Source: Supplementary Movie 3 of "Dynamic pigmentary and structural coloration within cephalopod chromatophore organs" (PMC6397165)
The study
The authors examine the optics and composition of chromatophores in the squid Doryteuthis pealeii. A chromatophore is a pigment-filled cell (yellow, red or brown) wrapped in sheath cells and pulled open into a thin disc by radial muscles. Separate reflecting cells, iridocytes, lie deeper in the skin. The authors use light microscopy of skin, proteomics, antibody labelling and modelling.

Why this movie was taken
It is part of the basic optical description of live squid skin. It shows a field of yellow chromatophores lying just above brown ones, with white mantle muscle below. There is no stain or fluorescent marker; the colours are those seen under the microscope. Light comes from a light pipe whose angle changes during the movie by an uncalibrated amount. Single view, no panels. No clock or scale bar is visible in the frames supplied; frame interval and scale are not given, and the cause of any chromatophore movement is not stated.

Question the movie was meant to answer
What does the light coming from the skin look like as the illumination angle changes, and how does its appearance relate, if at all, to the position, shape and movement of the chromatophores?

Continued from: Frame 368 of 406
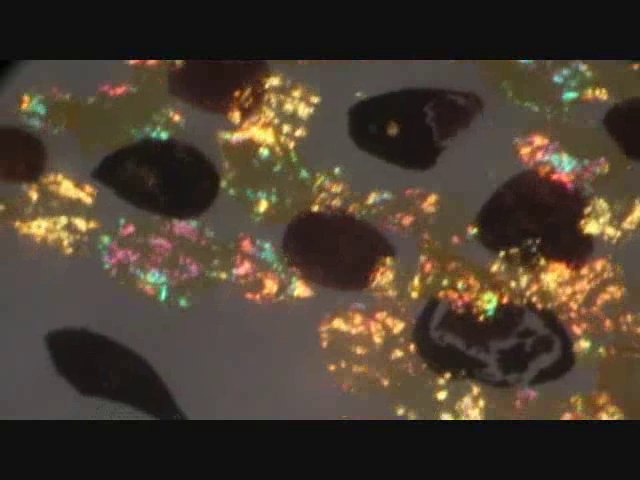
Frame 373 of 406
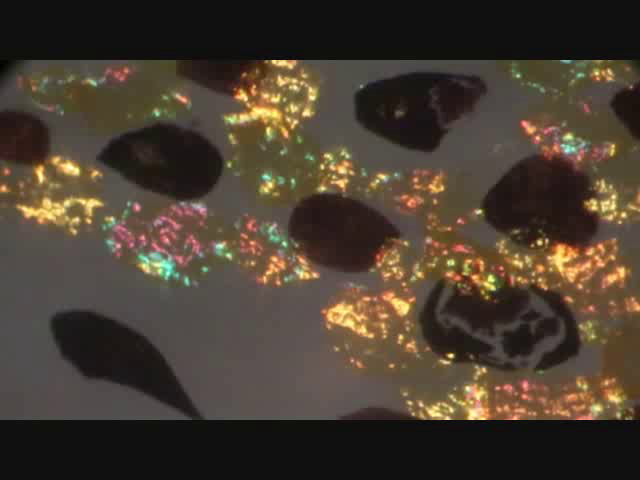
Most brown chromatophores still hold their pigment gaps and nearly their size, but the left oval has begun to close, losing about a tenth of its area while the skin slides on as one sheet; its radial muscles are probably easing first. The reflectors keep retuning within that nearly fixed arrangement. The green patch over the lower gap-bearing cell shrinks gradually to a few facets, and the orange spot over the upper one dims and splits late. Meanwhile gold points beside the lower gap-bearing cell merge into a bright fold, and pink facets beneath the left oval resolve into dense short streaks. Finer points partly reflect sharper focus, but opposite gains and losses with bare tissue nearly constant fit a changing light angle or skin tilt.

The sliding skin brings more yellow tissue into view below the lower gap-bearing cell, filled with pink and gold glints, which again links most reflectors with yellow areas. Fine glints still cross the right cell's lower pigment, as expected of a shallow source. No yellow cell clearly changes shape, leaving co-movement untested.

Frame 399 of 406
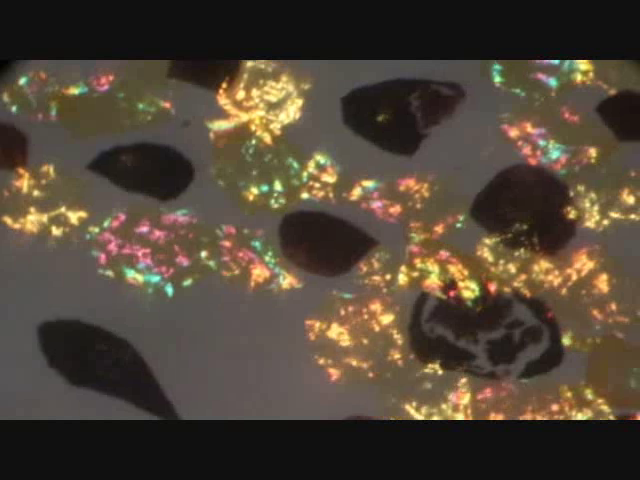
The brown chromatophores now give up the tension they had been holding and close gradually. The left oval narrows and flattens most, the central one regains its point, and the upper-left and right cells shrink too, while the gap-bearing cells lose only a little width. Spacing between cells barely changes, so easing radial muscles and elastic recoil fit better than a magnification change.

The reflectors do not withdraw with the brown pigment. As the upper-left cell's margin retreats, its gold neighbour stays put and becomes a folded sheet, and pink and green facets hold their places between the left and central ovals. Elsewhere they retune. The patch over the lower gap-bearing cell spreads late into gold, green and red folds still shining in front of pigment, the gold fold beside it breaks into points, and the upper gap-bearing cell's spot shifts from orange toward yellow-green. Light angle or skin tilt probably drives this.

Most glitter therefore appears shallow and tied to yellow areas, but stable yellow outlines leave co-movement untested.

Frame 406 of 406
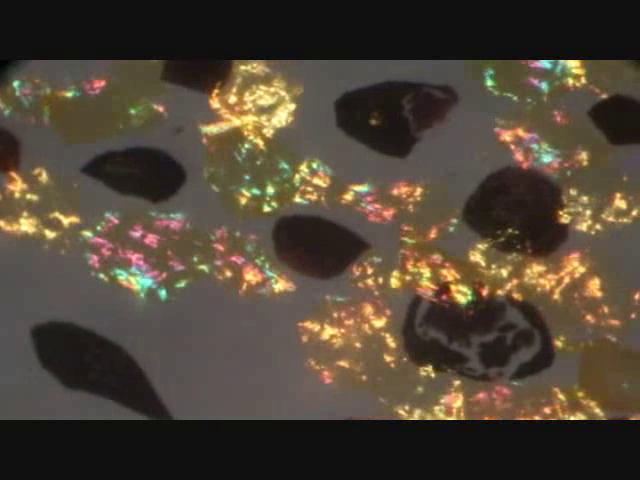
The brown chromatophores have nearly finished closing, so their radial muscles probably hold a low, steady tension. The left and central ovals narrow only slightly further, and the other cells keep their outlines and pigment gaps as the skin slides on as one sheet.

With pigment this still, the reflectors keep retuning. The upper gap-bearing cell's spot returns from yellow-green to orange-gold, so its hue change is reversible, as expected of tilt or light angle acting on one layered structure. Blue-green facets gather along the lower margin of the yellow cell beneath the left oval. The patch over the lower gap-bearing cell becomes more orange, and a red facet at that cell's edge disappears.

Across the movie, glitter responds largely independently of brown-cell expansion, and many glints shine in front of brown pigment within yellow areas. Shallow reflectors in or around yellow chromatophores, possibly their sheath cells, best explain this. The nearly constant yellow outlines never tested co-movement, and this view cannot identify the reflecting cell or protein.

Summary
Squid skin layers two colour systems. Radial muscles stretch pigment cells into thin discs, while ordered nanostructures reflect light by interference. Here the yellow chromatophores stay spread and almost still, with small, variously tilted reflectors glittering over them. The brown chromatophores change size repeatedly and often in shared steps. Two groups open in turn between frames 43 and 63, and all retract by 108. Nearly all reopen together at 117–132, the left oval doubling its area. Later steps come at 153–160, 238–252, 321–331 and 353–361, and most cells close by 399–406. Some openings are solitary, such as the central oval's at 172–185. Partly shared motor drive fits this; motor neurons serving several chromatophores are reported in cuttlefish (PMC13345625). Two steps, near 44 and 117, coincide with light dipping and returning, so a light response is not excluded.

The glitter follows another course. It rearranges abruptly before frame 27, nearly vanishes by 116–140, shifts toward longer wavelengths by 185, and returns across many yellow cells by 200–210. It keeps retuning to the end, most strikingly at 365–371 beneath the left oval, with bare tissue almost constant. Gains beside losses point to changing light angle or skin tilt. From about frame 331 the skin also slides, carrying the reflectors with their neighbouring cells.

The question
The movie answers partly. The light is angle-dependent, multi-hued glitter that switches facet by facet, although the angle was uncalibrated and skin tilt may contribute. At frame 141 bare tissue is as bright as at 76, yet glitter covers less than a tenth of the area; the yellow cells remain spread and are then visible by absorption alone. Glitter maps mainly onto yellow chromatophore areas, with little in bare skin (frames 1, 210, 348, 406). It does not gather inward as brown cells retract (88, 297, 399), and brown expansion brings no burst of it (132, 246). Many glints stay gold in front of brown pigment, so those are shallow, but where the upper-left cell spreads over gold (353–365) some turn amber and may lie beneath thin pigment. Yellow outlines barely change, so whether glitter moves with yellow cells is untested. A source in or around yellow chromatophores, perhaps their sheath cells, is likely but not identified.

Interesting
1. Neighbouring yellow areas keep characteristic hues through large changes in brightness: mainly pink, with a green fringe, below the left brown oval, and gold beside the upper-left cell (frames 1, 210, 348, 399). Layer spacing may differ between cells, though local tilt could mimic this. The persistence is clear; the cause is moderate confidence. Test with angle-calibrated spectra, then electron microscopy of the same cells.

2. The dark upper gap-bearing cell carries its own reflections: gold speckle creeping along its rim (146–176), then a spot that becomes a ring, a point, and shifts reversibly between orange and yellow-green (210, 297, 399, 406). Brown-cell sheaths may reflect too; in a companion clip, brown and red cells show a coppery sheen across their own discs. A small retracted chromatophore above could also explain the spot. I am confident of the reflections, not of their source. Test with optical sectioning and reflectin antibody labelling.

3. Two brown cells keep pale pigment gaps through repeated shape changes, although the channels narrow and widen (1, 88, 145, 406). Granules may be tethered into cohesive masses that tear and partly rejoin. The persistence is clear; the mechanism is a guess. Test by stimulating the motor nerves while tracking granules, then imaging the network between them.

